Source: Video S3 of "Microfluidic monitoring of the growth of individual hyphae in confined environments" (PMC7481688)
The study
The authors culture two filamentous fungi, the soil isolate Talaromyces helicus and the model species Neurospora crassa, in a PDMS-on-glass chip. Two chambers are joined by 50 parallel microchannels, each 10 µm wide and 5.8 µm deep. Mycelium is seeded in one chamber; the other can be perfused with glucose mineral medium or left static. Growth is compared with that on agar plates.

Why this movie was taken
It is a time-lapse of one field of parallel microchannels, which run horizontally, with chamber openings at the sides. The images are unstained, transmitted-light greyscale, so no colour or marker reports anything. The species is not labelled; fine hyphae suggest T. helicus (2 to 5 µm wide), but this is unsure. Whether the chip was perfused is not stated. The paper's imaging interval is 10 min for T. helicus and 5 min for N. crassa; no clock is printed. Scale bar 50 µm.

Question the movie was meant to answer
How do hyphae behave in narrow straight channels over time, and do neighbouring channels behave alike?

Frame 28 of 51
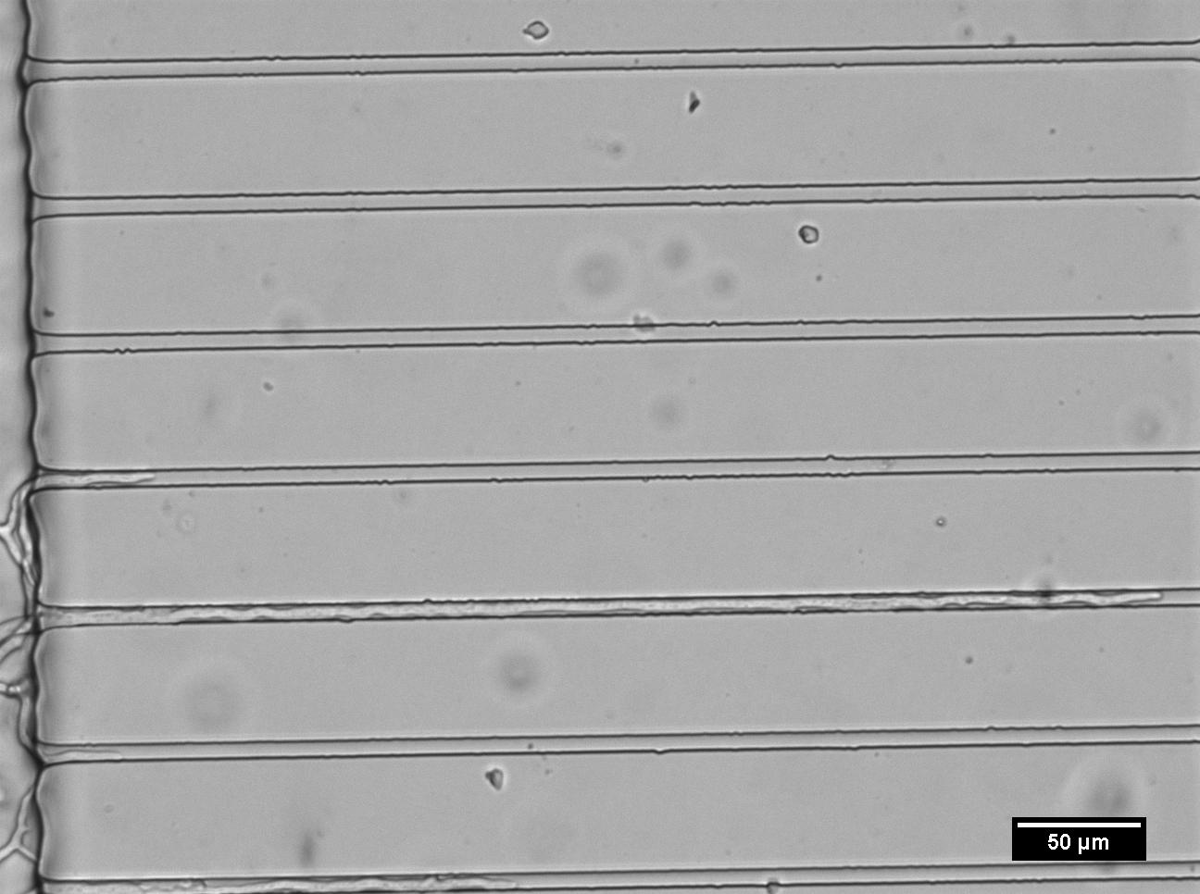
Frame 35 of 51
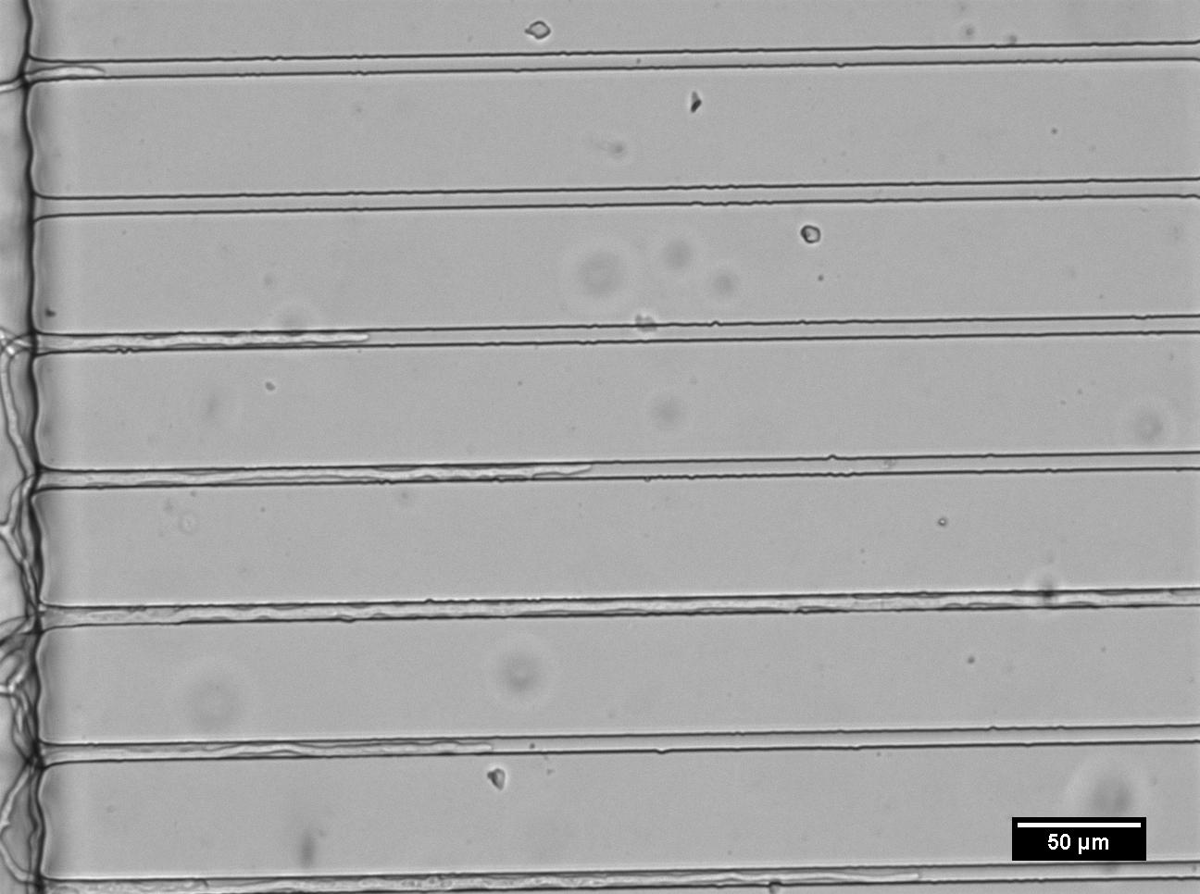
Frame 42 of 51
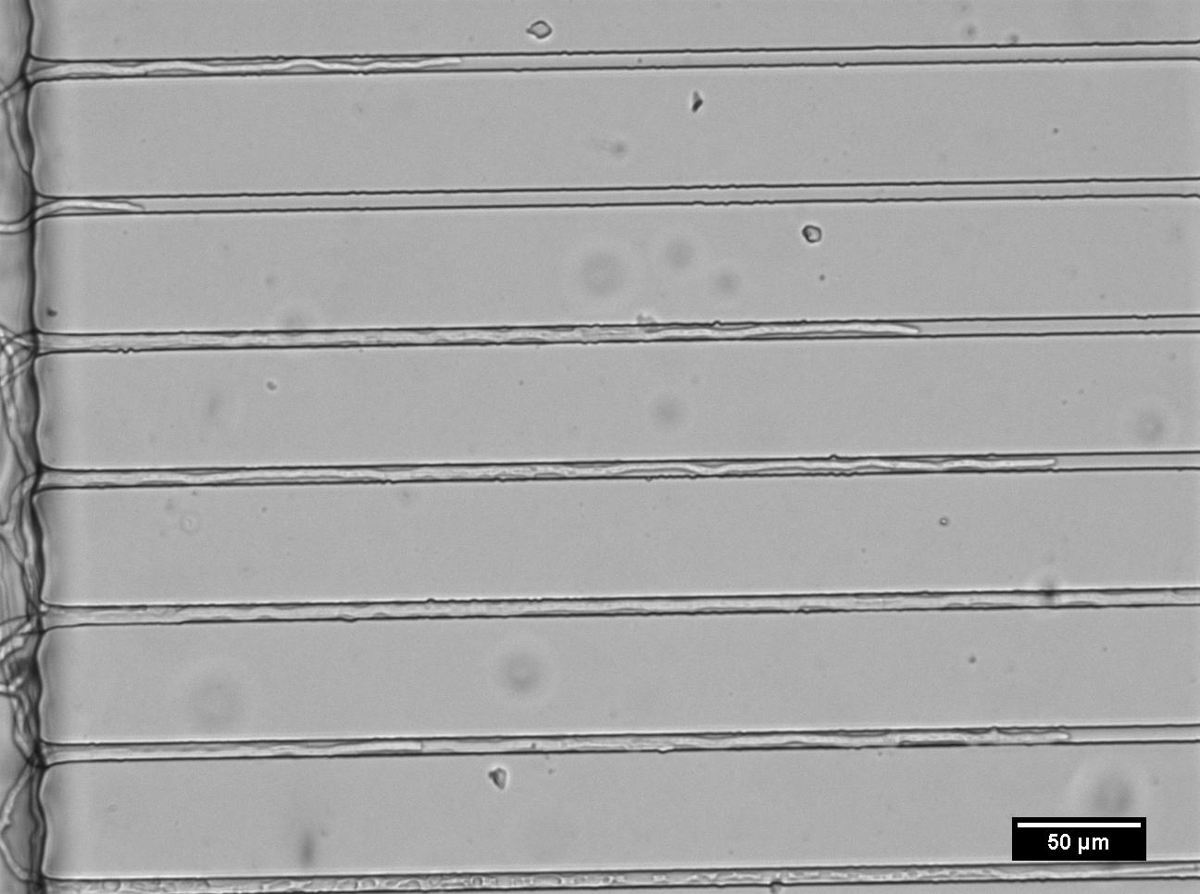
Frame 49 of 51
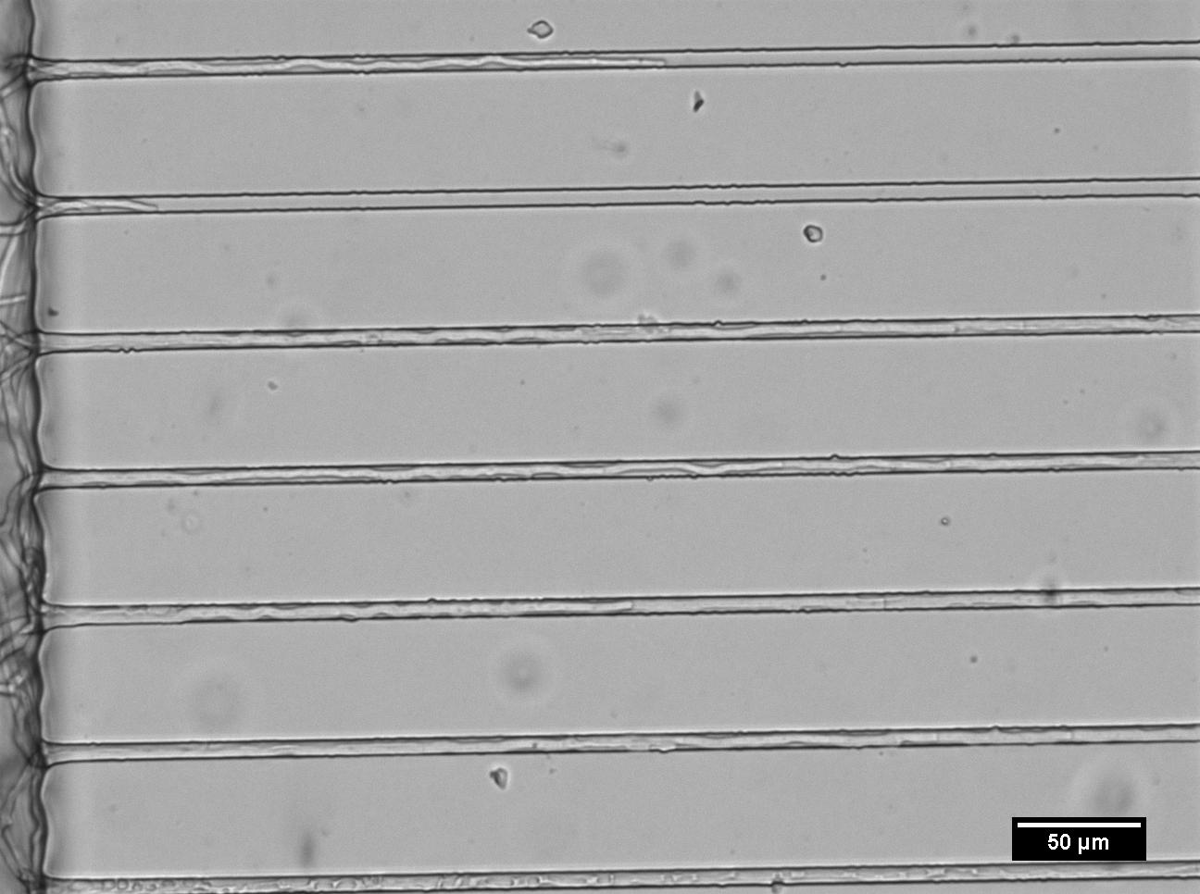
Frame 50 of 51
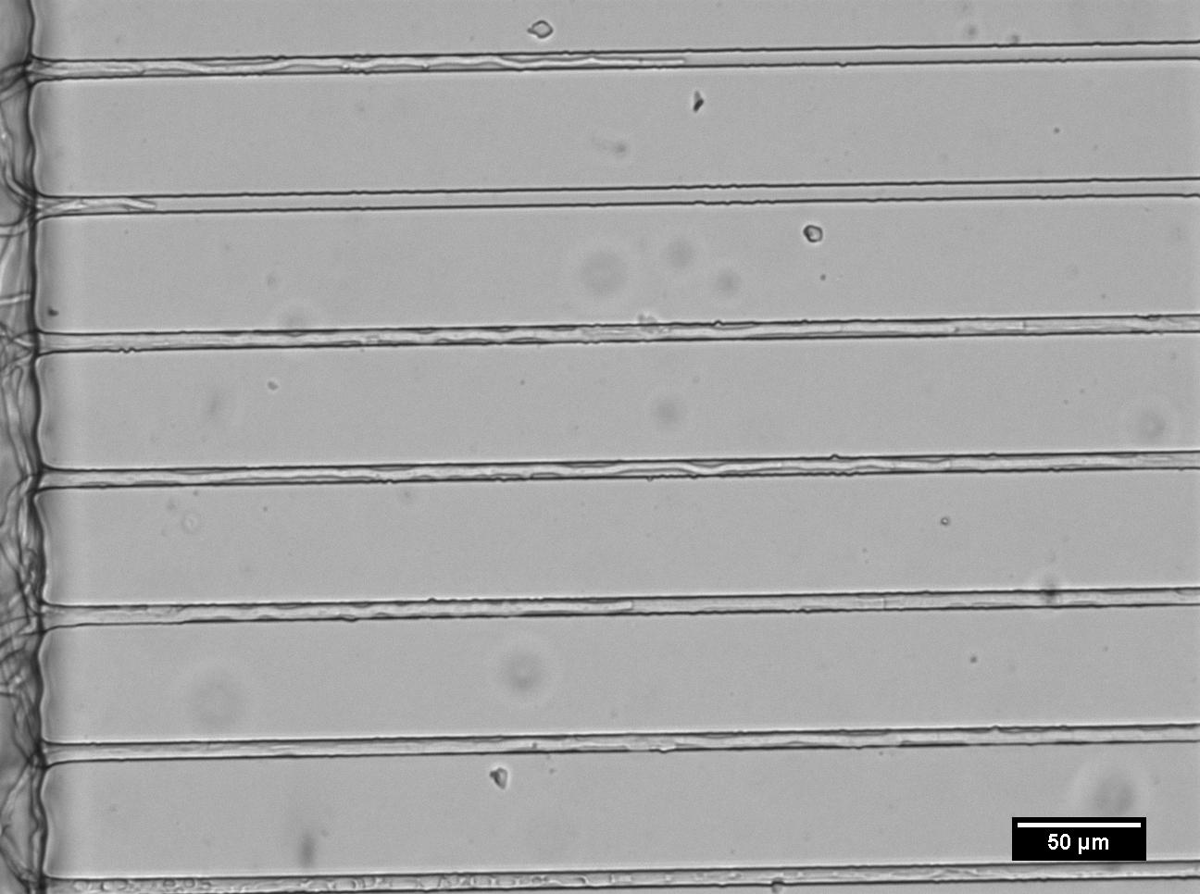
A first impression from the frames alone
The two latest entrants slow or stop while open channel lies ahead. Seen: the hyphae in channels 3, 4 and 6 run out of view at about 27 to 40 µm per frame. In the same period the topmost tip decays from about 20 to under 10 µm per frame, and its neighbour stops by about frame 45 without swelling or bursting. The geometry is nominally identical and no obstacle is visible. The leader also came from the open chamber and was fast, so that route alone does not explain the slowing; late arrival fits better. Inference: the colony may be rationing cytoplasm among many tips, nutrient or oxygen may be falling near a crowded wall, or these tips may belong to weakly supplied minor branches. A hidden defect in these two channels is not excluded.

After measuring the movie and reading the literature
Two fungal threads slow while neighbours keep growing
In one field of seven narrow channels the last two fungal threads to enter slowed, and one of them stopped, with empty channel ahead while three neighbours kept growing, but neither of two late entrants in two other movies stopped, and the cause was not tested.

What could not be tested comes first. The parents of these fungal threads lie outside the frame, perfusion and species are unlabelled, and nothing was cut or refreshed. The movie cannot show why a tip slows.

A thread grows only at its tip and depends on material sent from behind. The first reader saw the last two tips to enter slow with empty channel ahead, and suspected late arrival.

The slowing is real in 2 of 7 tips. The topmost ran at 19-23 µm per frame until frame 43, then fell to 8 and stayed there. Its neighbour entered at frame 38, began at 14 µm per frame and was still from frame 46, about 45-50 µm inside (pictures). Three other tips ran at 25-39 in frames 40-43. The upper tip's decay starts later than the reader said, and it never stops. The two channels are not narrower than four others measured; depth is unknown.

Late arrival fits this field but not the others tested. For it: both slow tips are the last two, and each is slowest for its depth. Against it: over 150-400 px speed shows no clear trend with entry order, and the second entrant also slowed for a while before partly recovering. In two other movies 0 of 2 late entrants slowed. The one in S2 accelerated from 8.7 to 13.0 µm per frame, though the earliest tips there were faster still, at 11-18. The one in S4 was the fastest of four tracked tips. These are one tip per movie, in conditions that may differ. In S1 all four tracked tips still in view slowed together, which looks like a shared limit; S3 differs because fast and slow tips coexist.

I favour ordinary differences between hyphae, at about 0.4. Weak supply is an inference. Local shortage, a pause before branching, inhibition by neighbours, and a hidden depth defect remain open. Newcomers crowd the lower mouth only after its tip had begun to slow.

The source paper reports decelerating hyphae (Fig 5b), temporary stops, chambers where some hyphae stop while others grow, and pauses in late-started channels facing an oncoming hypha. No oncoming hypha is visible here. I viewed Figs 1, 3 and 5 only; Fig 4 was read through its caption and text. Wide variation among Neurospora hyphae in identical channels is published (PMC4632079).

What is left as new is small: one field in which the two slow tips are the two latest. Regressing speed on entry time and parent hypha across many channels would settle it.

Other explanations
1. Falling nutrient or oxygen, in the chip or at crowded mouths (about 0.25). For: the paper reports decelerating T. helicus, mainly in static chips (Fig 5b); in S1 all 4 tracked tips still in view fall from about 2-3 µm/frame (frames 66-74) to 0.0-0.6 (frames 90-97), at positions from 784 to 1070 px. Against: in S3 channels 3, 4 and 6 stay fast in the same frames and new hyphae keep arriving at the slow mouths. Untested: no concentration was measured.
2. Pause before branching, or a second hypha in the channel (about 0.12). For: the paper links T. helicus pauses to branching and says a second hypha is slower; motion resumes behind the stopped tip in frames 48-50. Against: slowing starts at frame 40, the newcomer at about 44; no branch is resolved before the movie ends.
3. A late-arrival effect: inhibition, or resources drawn away by neighbours that have crossed (about 0.1). For: 2 of 2 latest tips in S3; channel 1 slows from 44 as channels 4 and 6 exit at about 43. Against: 0 of 2 late entrants elsewhere slow; channel 2 slows from 40, before those exits.
4. Hidden depth defect, flow or wall peeling (about 0.1). For: depth is invisible. Against: normal widths and no visible obstacle.
5. Tracking or drift artefact (under 0.02). Against: neighbours track normally and the static tip is visible by eye.

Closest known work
Nearest: PMC7481688 (source, opened). Same device; reports deceleration, some hyphae stopping while others grow, and pauses in late-started channels. Differs: its late-channel pause involves an oncoming hypha, and I found no test of entry order. What is left as new: only that in this one field the two slowing tips are the last two entrants, with no oncoming hypha seen.
PMC4632079 (opened, passages only): N. crassa hyphae in 10 x 10 µm channels differ greatly under equivalent conditions (about 20-700 µm/h; the fastest reach 2.5 mm in 23 h, the slowest stay under 300 µm). Same: strong variation between identical channels. Differs: grown from single conidia, and all kept extending.
PMC8480888 (opened, passages only): growth and branching in mazes; some side outgrowths arrest as nubs. Differs: not leading tips in straight channels.
PMC8092280 (not opened; abstract opening from search 27): hyphae in 1 µm channels. Differs: much tighter confinement.

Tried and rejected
Narrower channels: rejected for width only. Entry order as a general predictor: no trend at 150-400 px in S3 and 0 of 2 late entrants slow elsewhere, but matched-depth speeds in S3 favour it. Field-wide slowdown of S3: rejected, channels 3, 4 and 6 stay fast. First tracker with a low threshold gave false jumps (frame 6 misregistered; channel 2 after frame 43; channel 1 at frame 50) and was replaced by a higher threshold and checked by eye. The 60-150 px crossing speeds of early channels are inflated by interpolation at entry; they were used only to rank channel 2 as slowest, which its frame-by-frame values also suggest. An oncoming hypha: none seen in channels 1 or 2 within the field. S4 channel 1: stopped from frame 1, so its entry order is unknown. S4 channel 3, S1 channels 1 and 2, and following hyphae were not tracked numerically. Last windows of tips reaching the frame edge are truncated.

